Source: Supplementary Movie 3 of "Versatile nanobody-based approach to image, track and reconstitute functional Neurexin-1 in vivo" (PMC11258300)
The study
The authors put a small ALFA tag on Drosophila Neurexin-1 (Nrx-1), a low-abundance presynaptic adhesion protein, and use a nanobody that binds the tag inside living cells to study where Nrx-1 is and what it does.

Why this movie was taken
It is the tagged-Nrx-1 sample of a live-imaging pair; the control carries untagged Nrx-1. A dissected third-instar larva expresses ALFA-tagged Nrx-1 and a cytosolic nanobody-mScarlet fusion under the motor neuron driver BG380-Gal4. Temperature-sensitive Gal80 limits expression, to lower the background of unbound nanobody. Grey shows mScarlet, bound to tagged Nrx-1 or free in the cytoplasm. Single panel, single plane, one frame every 5 s for about 10 min (printed clock 0 to 595 s). Scale bar 10 µm. The legend says two-photon imaging of motor axon bundles, proximal regions; the methods also describe confocal imaging of the ventral nerve cord, which the wide field seems to fit better, so the microscope is unsure.

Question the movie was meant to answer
How is the mScarlet signal distributed in these neurons, and does its distribution or position change over time?

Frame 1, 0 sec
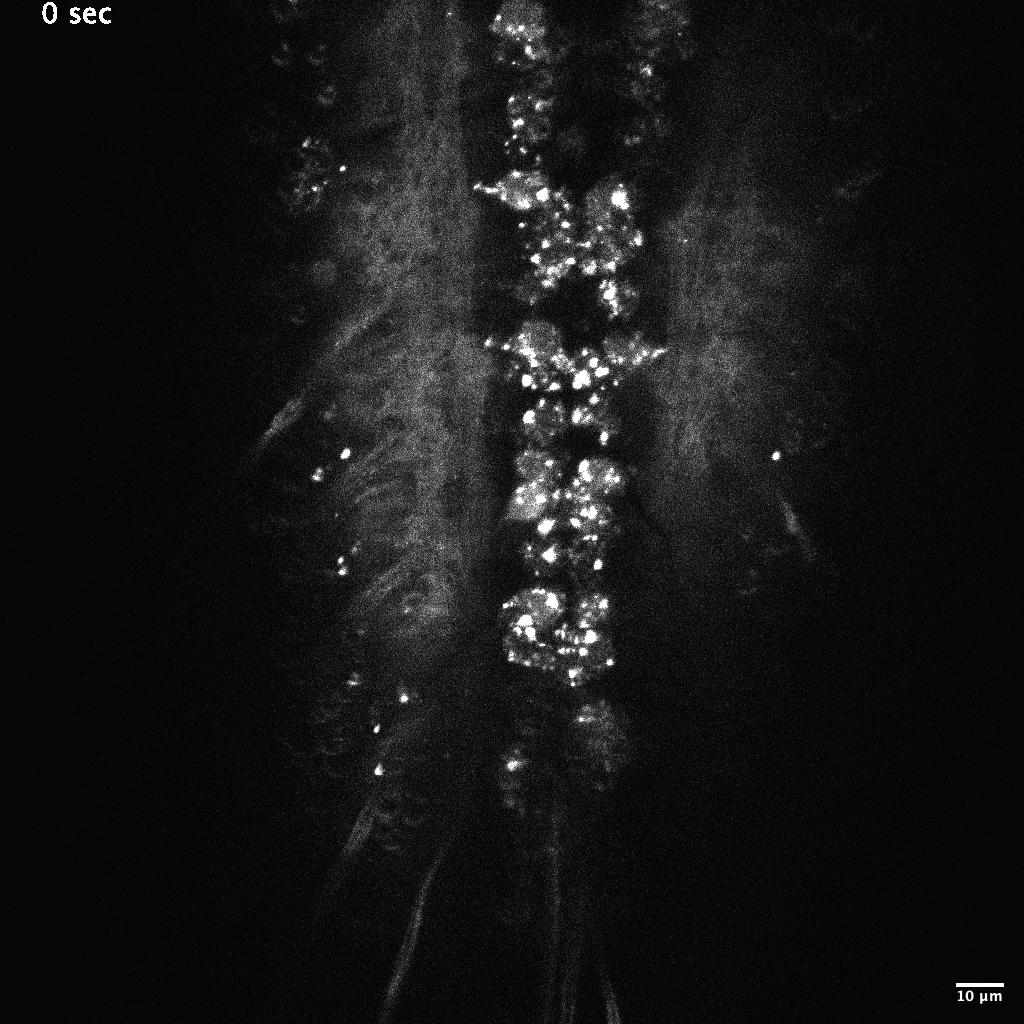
This is the ventral nerve cord of a larva, where motor neurons keep their cell bodies in the outer cortex, send neurites into the neuropil, and extend axons through segmental nerves to body-wall muscles. Nrx-1 is made in the cell body, passes through ER and Golgi, and is normally carried by vesicles along microtubules to presynaptic membranes, where it helps organise synapses. Because the nanobody is cytosolic, it can bind only tags that face the cytoplasm, so mScarlet can report Nrx-1 on organelles, vesicles or plasma membrane, but also free probe.

At the start, mScarlet is concentrated in paired clusters of cell bodies along the midline, as bright puncta over a dimmer cytoplasmic haze. Several cells taper toward the neuropil with puncta in the taper, probably the primary neurite. The neuropil on both sides and the exiting nerves carry a faint, mostly smooth signal, which could be free nanobody, dispersed Nrx-1, or both. Many somatic puncta are a micrometre or more across, too large for single transport vesicles; they are probably Golgi, endolysosomes or vesicle clusters. In the paired control, with untagged Nrx-1, the probe fills the same somata almost evenly, so free probe alone does not make these puncta; tagged Nrx-1 clumped in complex with the probe remains possible. The movie will test whether these puncta travel or stay put; one frame cannot show that.

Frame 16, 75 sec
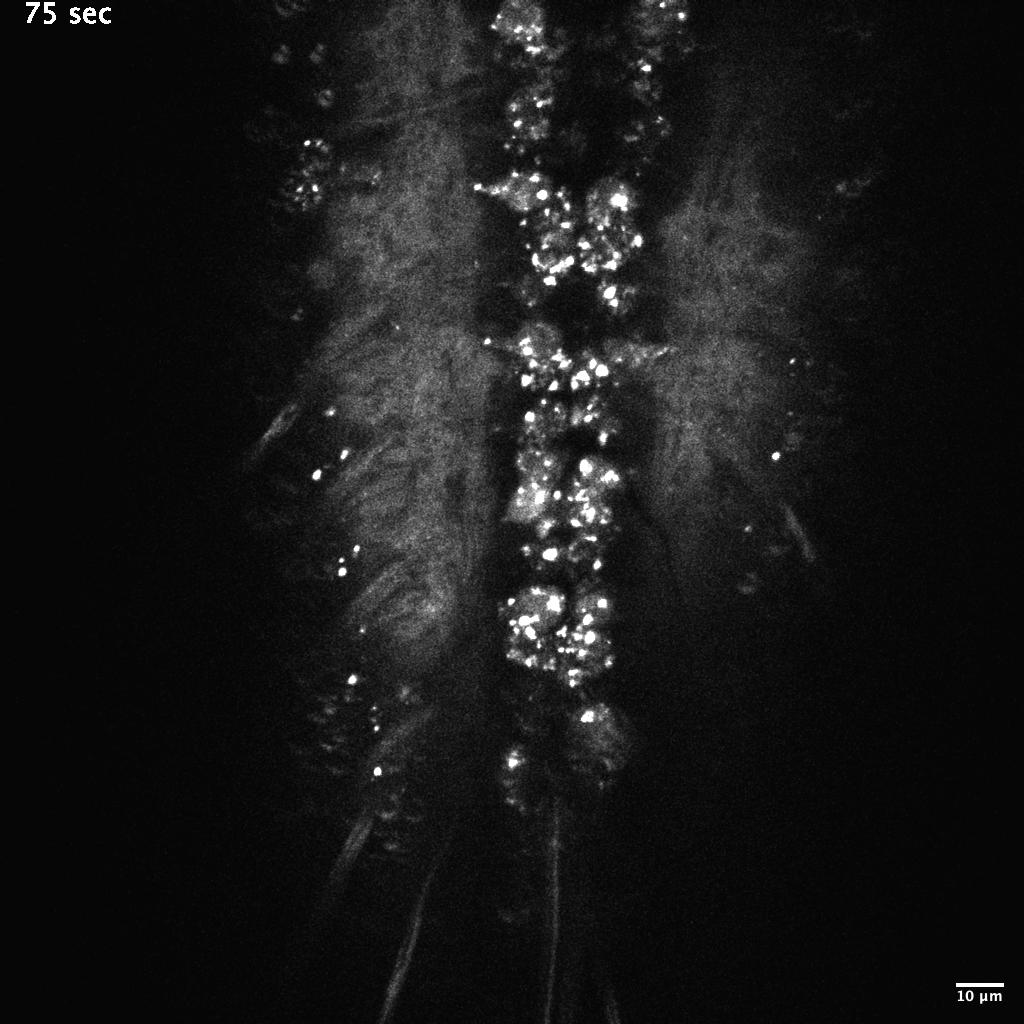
Most of the large Nrx-1/nanobody puncta stay anchored within their cell bodies. Bright spots in the midline clusters keep nearly the same places for 75 s, as does the spot at the tip of a neurite taper. In other fly motor neurons, microtubule motors carry vesicles at roughly 0.5-1 µm/s, enough to cross several cell bodies in this time, so these puncta are not in sustained transport. That fits resident Golgi, endolysosomes or immobile probe aggregates, and weakens the idea that they are vesicle clusters on their way out.

Smaller puncta are less settled: some within the somata and tapers dim, appear or rearrange. Local organelle movement could contribute, but lateral puncta and transverse neuropil fibres also come into view while some nerves fade, so a slight focal shift probably explains much of this. The neuropil and nerves remain mostly smooth, with no clear stream of puncta leaving the somata. Small, fast carriers could still be missed at one plane every 5 s.

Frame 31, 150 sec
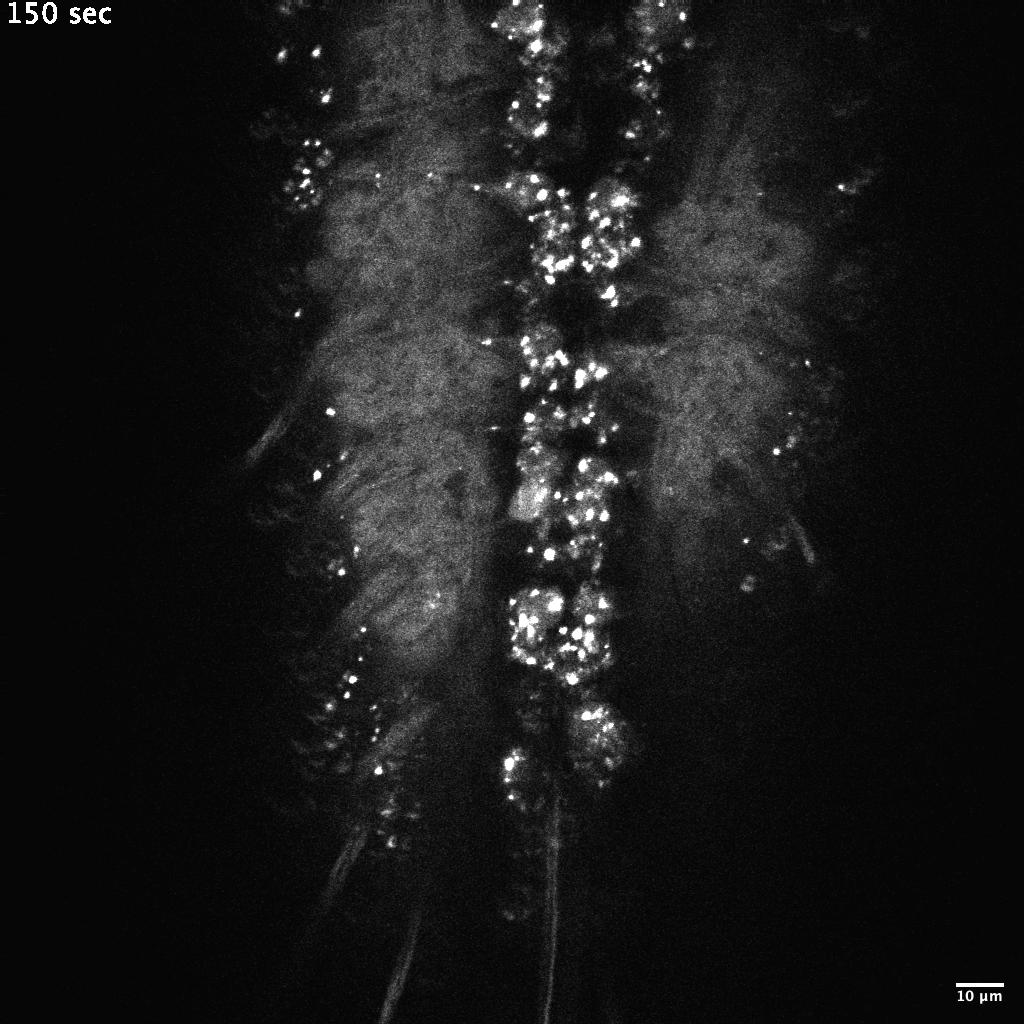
Large Nrx-1/nanobody puncta mostly remain held within the midline somata, now for 150 s, strengthening the case for resident organelles or immobile aggregates over cargo in sustained transport.

Outside the somata, one carrier does travel. In a lateral nerve root, a discrete punctum moves smoothly toward the neuropil, covering about 9 µm between 90 and 130 s (roughly 0.2 µm/s) before it dims. A bright punctum in a lateral cell beside it stays put, so this is not tissue drift. If it lies in a motor axon, the run is retrograde and probably dynein-driven; its speed, averaged over 40 s, is below that of fast vesicle runs.

Other puncta now lie in a row across the neuropil, in line with the tapered cell whose tip spot was noted earlier, so they probably sit in its primary neurite or in neighbouring fibres. Further back, a fine process beside the midline shows a punctum that brightens from about 110 s without advancing. These puncta need not have just arrived: the opposite taper dims, longitudinal tracts blur and lateral cell puncta sharpen, pointing to focal drift. No punctum can be followed from a soma into its neurite.

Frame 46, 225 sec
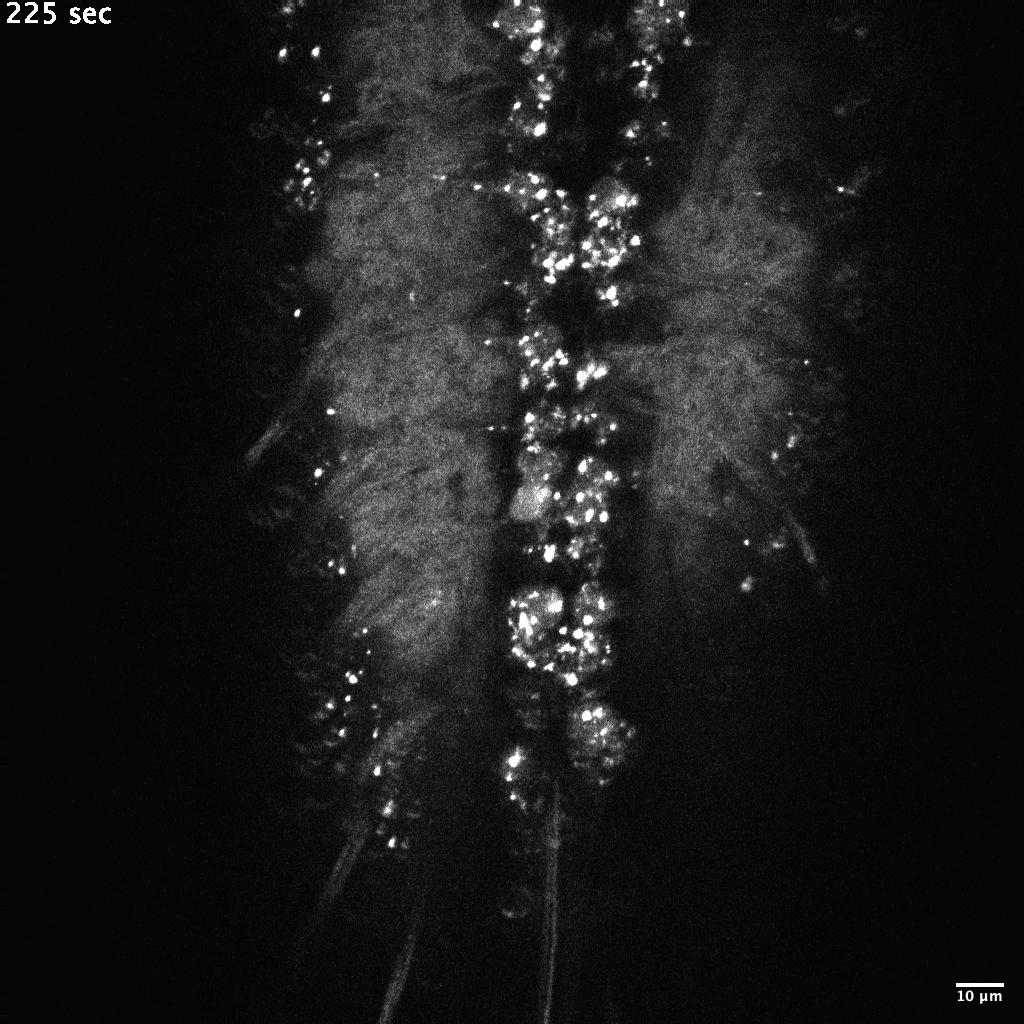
Motor neurons now show Nrx-1/nanobody carriers moving along nerve and neuropil fibres. In a posterior nerve one punctum travels toward the cord, about 15 µm from 140 to 220 s (near 0.2 µm/s), with a pause around 180 s. A second crosses the lateral neuropil toward the midline, about 12 µm between 190 and 220 s (0.4 µm/s). A third, probably the carrier that entered by the lateral nerve root earlier, advances about 6 µm between 190 and 215 s, then brightens and turns toward the head. Each can be followed frame by frame while neighbours stay still, so focus change cannot explain them. All three move inward; in motor axons that would be retrograde.

Other puncta barely travel. In the row beside the tapered midline cell, one middle punctum creeps 2-3 µm toward the soma. On the fine process beside the midline, the single punctum resolves into two by about 180 s, and the fainter moves about 3 µm toward the soma. Most large puncta stay in the somata. One midline soma is filled almost evenly with mScarlet beside strongly punctate neighbours, probably because it has more free probe relative to tagged Nrx-1.

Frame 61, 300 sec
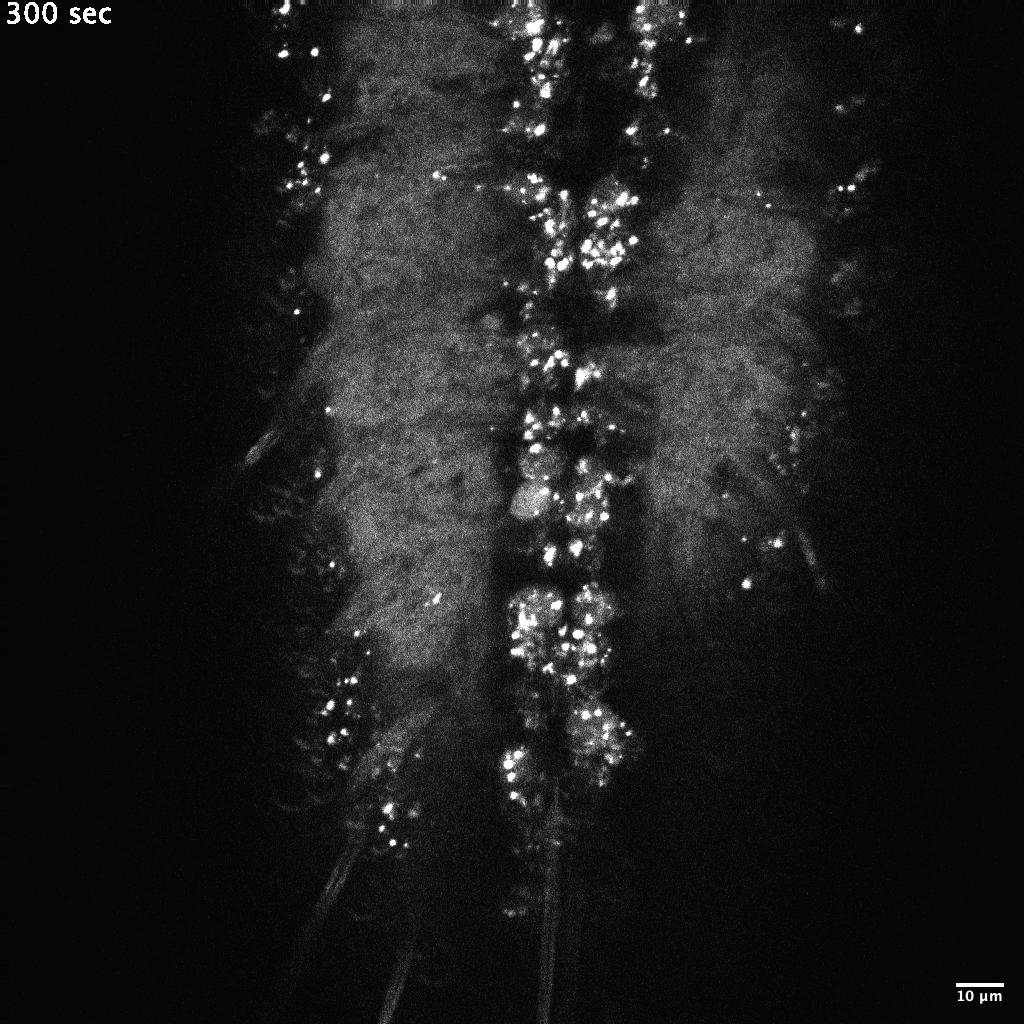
Motor neurons keep most of their large Nrx-1/nanobody puncta in the somata through 300 s, while single carriers in the neuropil alternate rests with runs. The one that turned toward the head creeps about 3 µm by 250 s, rests until about 270 s and then fades. On a transverse fibre of the opposite neuropil, a punctum that sits near the lateral edge from about 235 s sets off around 290 s and has covered 3-4 µm toward the midline by 300 s, while a stationary punctum on a neighbouring fibre holds its place to within half a micrometre. Beside a midline soma, a small punctum moves 2-3 µm toward the cell from 285 to 300 s and almost reaches its edge, consistent with cargo returning to the soma.

The two bright puncta nearest the tapered midline soma lie within about 1 µm of their 225 s places, and the outermost one dims almost from view. Deeper in the posterior neuropil, an elongated spot brightens in place, and from about 260 s a short puncta-bearing process appears beside a midline soma, probably a primary neurite entering the focal plane rather than new outgrowth, because lateral puncta sharpen and one nerve root fades over the same interval.

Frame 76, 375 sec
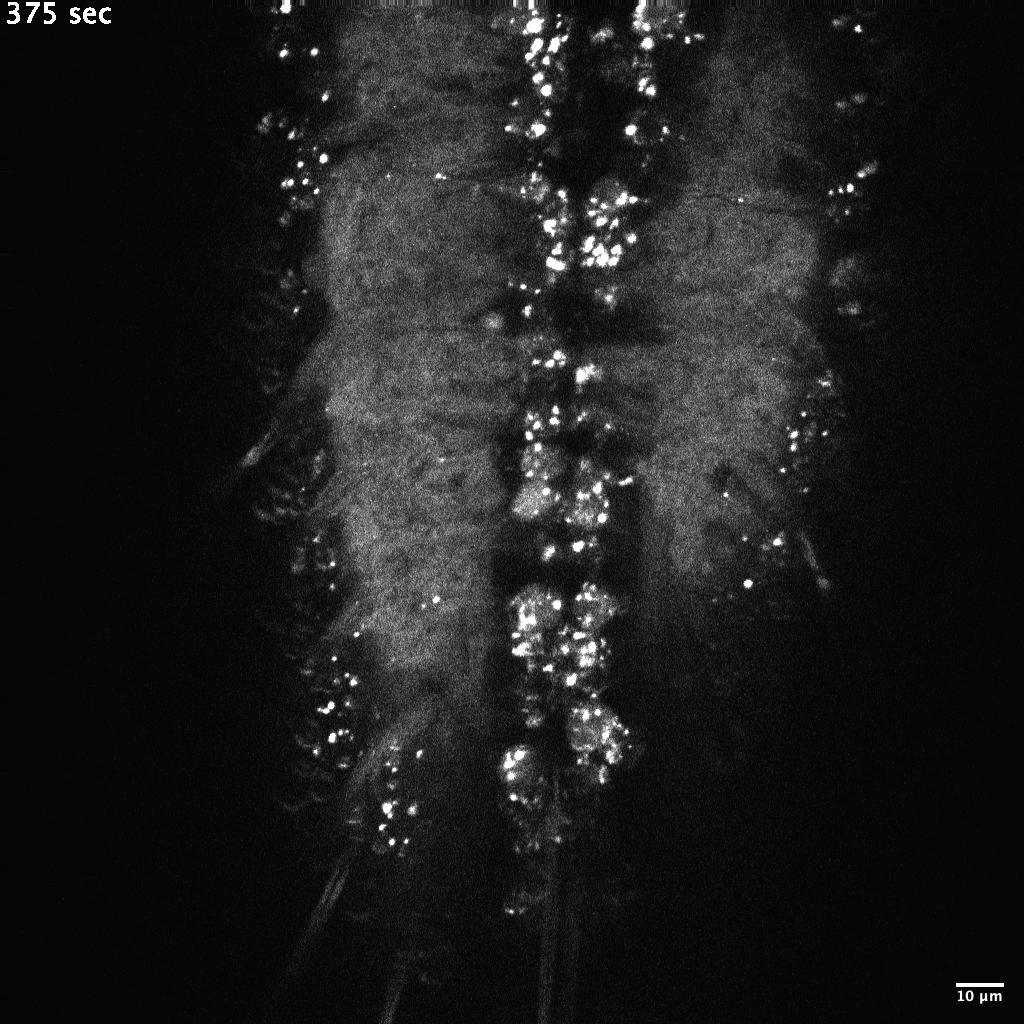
A neuropil carrier completes a short run and stops, while motor neurons still hold most of their large Nrx-1/nanobody puncta inside the somata. On the opposite transverse fibre, the punctum that had left the lateral edge continues about 5 µm toward the midline between 300 and 320 s (about 0.3 µm/s), then sits within half a micrometre of one spot until 375 s. It is visible in every frame, and the stationary punctum on the neighbouring fibre keeps its place as the carrier passes, so this is motor-driven transport followed by a pause rather than another punctum entering focus.

In the row beside the tapered midline soma, the brightest punctum holds its place while those closer to the soma fade. The elongated posterior neuropil spot now resolves into two puncta about 3 µm apart, perhaps two organelles separating along a neurite or simply a clearer view of both.

Lateral somata and a nerve root come into view while a posterior nerve fades, so focal drift continues to decide which structures are seen. The nerves show no clear travelling puncta in this interval.

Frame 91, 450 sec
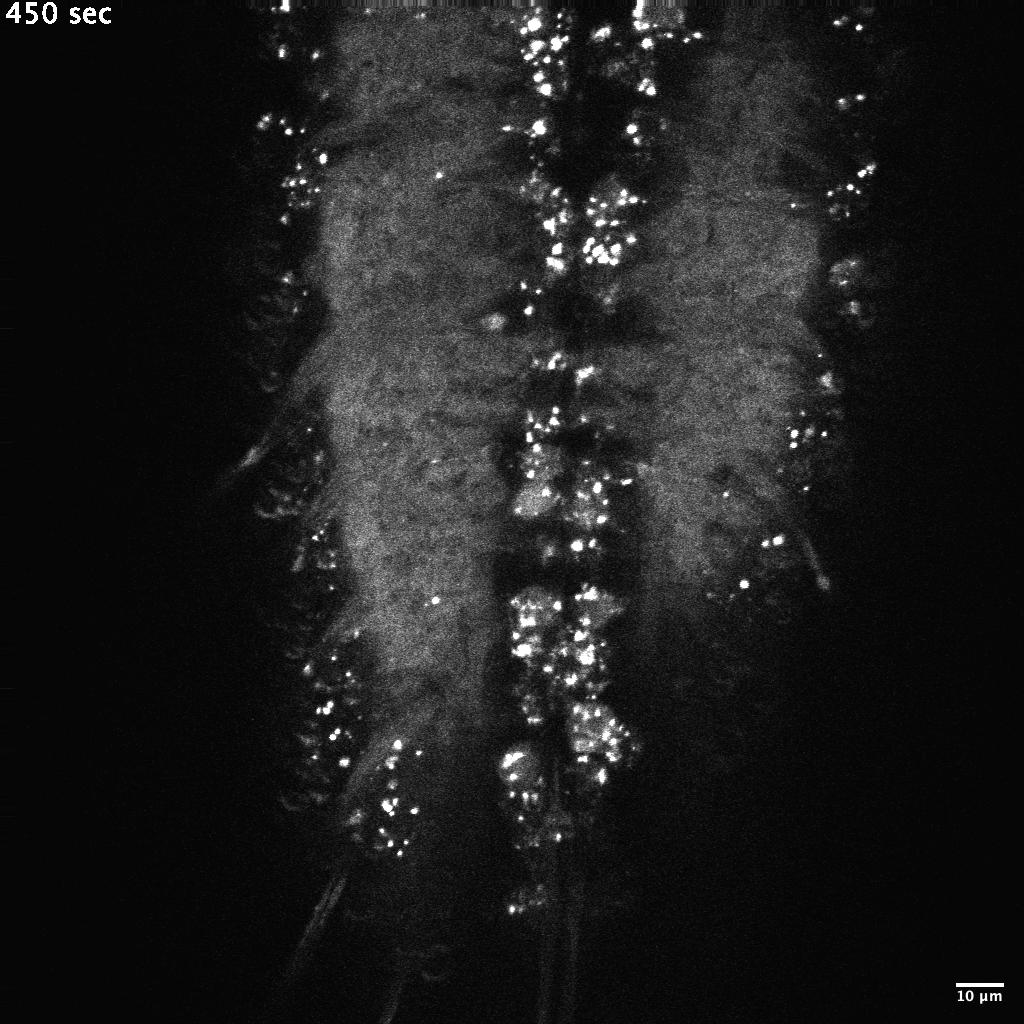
The paused neuropil carrier now reverses, so the cargo on this fibre moves both ways. On the opposite transverse fibre the punctum creeps 1-2 µm outward from about 385 s, then runs back along the same fibre, about 9 µm between 420 and 450 s, and ends near the lateral edge where it began. Its mean speed is 0.3 µm/s, and the fastest 5 s step reaches about 0.7 µm/s. It dims midway but is seen in every frame, so it is one carrier and not two puncta trading visibility. Going in, stopping and coming back on one track fits opposing motors on the same cargo, probably kinesin and dynein; the fibre's polarity is unknown, so neither leg can be called anterograde. In BG380-driven motor axons, Rab7 endosomes likewise move in both directions (PMC5802963).

Most other puncta rest. The posterior neuropil pair did not keep separating: its brighter member stays in place and the fainter one dims, which favours two nearby, mostly stationary organelles or aggregates. The brightest punctum in the row beside the tapered midline soma also holds its position as its neighbours fade. Many large puncta remain in the midline somata, and the exiting nerves show no visible export.

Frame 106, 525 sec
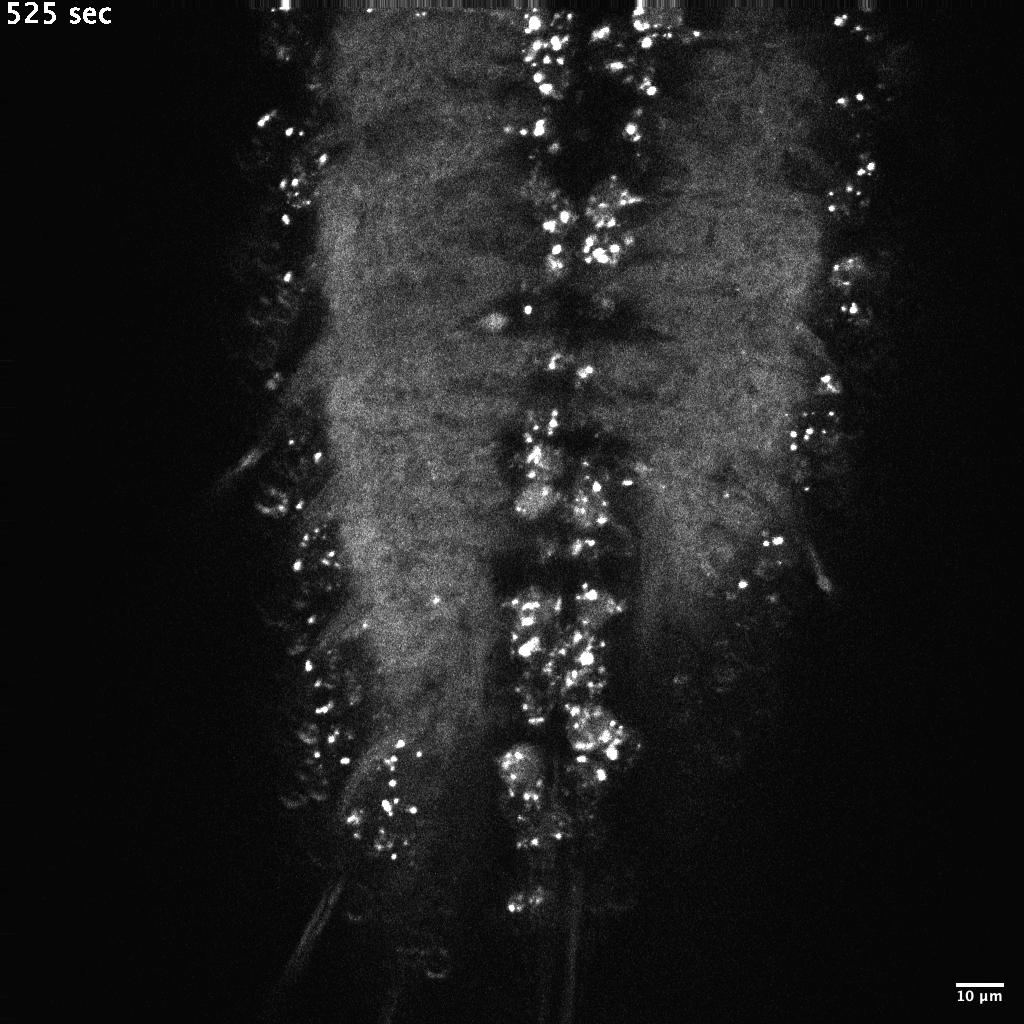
Two neuropil carriers run toward the midline, one of them the carrier that had just gone outward. At the lateral end of the opposite transverse fibre it reverses again at about 455 s and moves back in by 4-5 µm before 500 s, then fades from about 515 s. Two reversals in one recording show cargo moved back and forth rather than delivered steadily.

In the posterior neuropil on the same side, a second punctum appears at about 455 s, rests until 475 s and then moves about 5 µm toward the midline by 490 s (about 0.4 µm/s). It meets a punctum that has kept its position since at least 450 s; by 505 s a punctum lies on the far side, so the carrier may have passed it. A fine process becomes clearer along the same line from about 490 s, so the stationary punctum is probably an organelle or stalled carrier in a neurite that still lets other cargo by.

Many large puncta remain inside the midline somata. The brighter member of the posterior neuropil pair on the other side stays in place, though dimmer. Posterior cell profiles emerge while posterior nerves fade, so focal drift explains many gains and losses. No export along the nerves is visible.

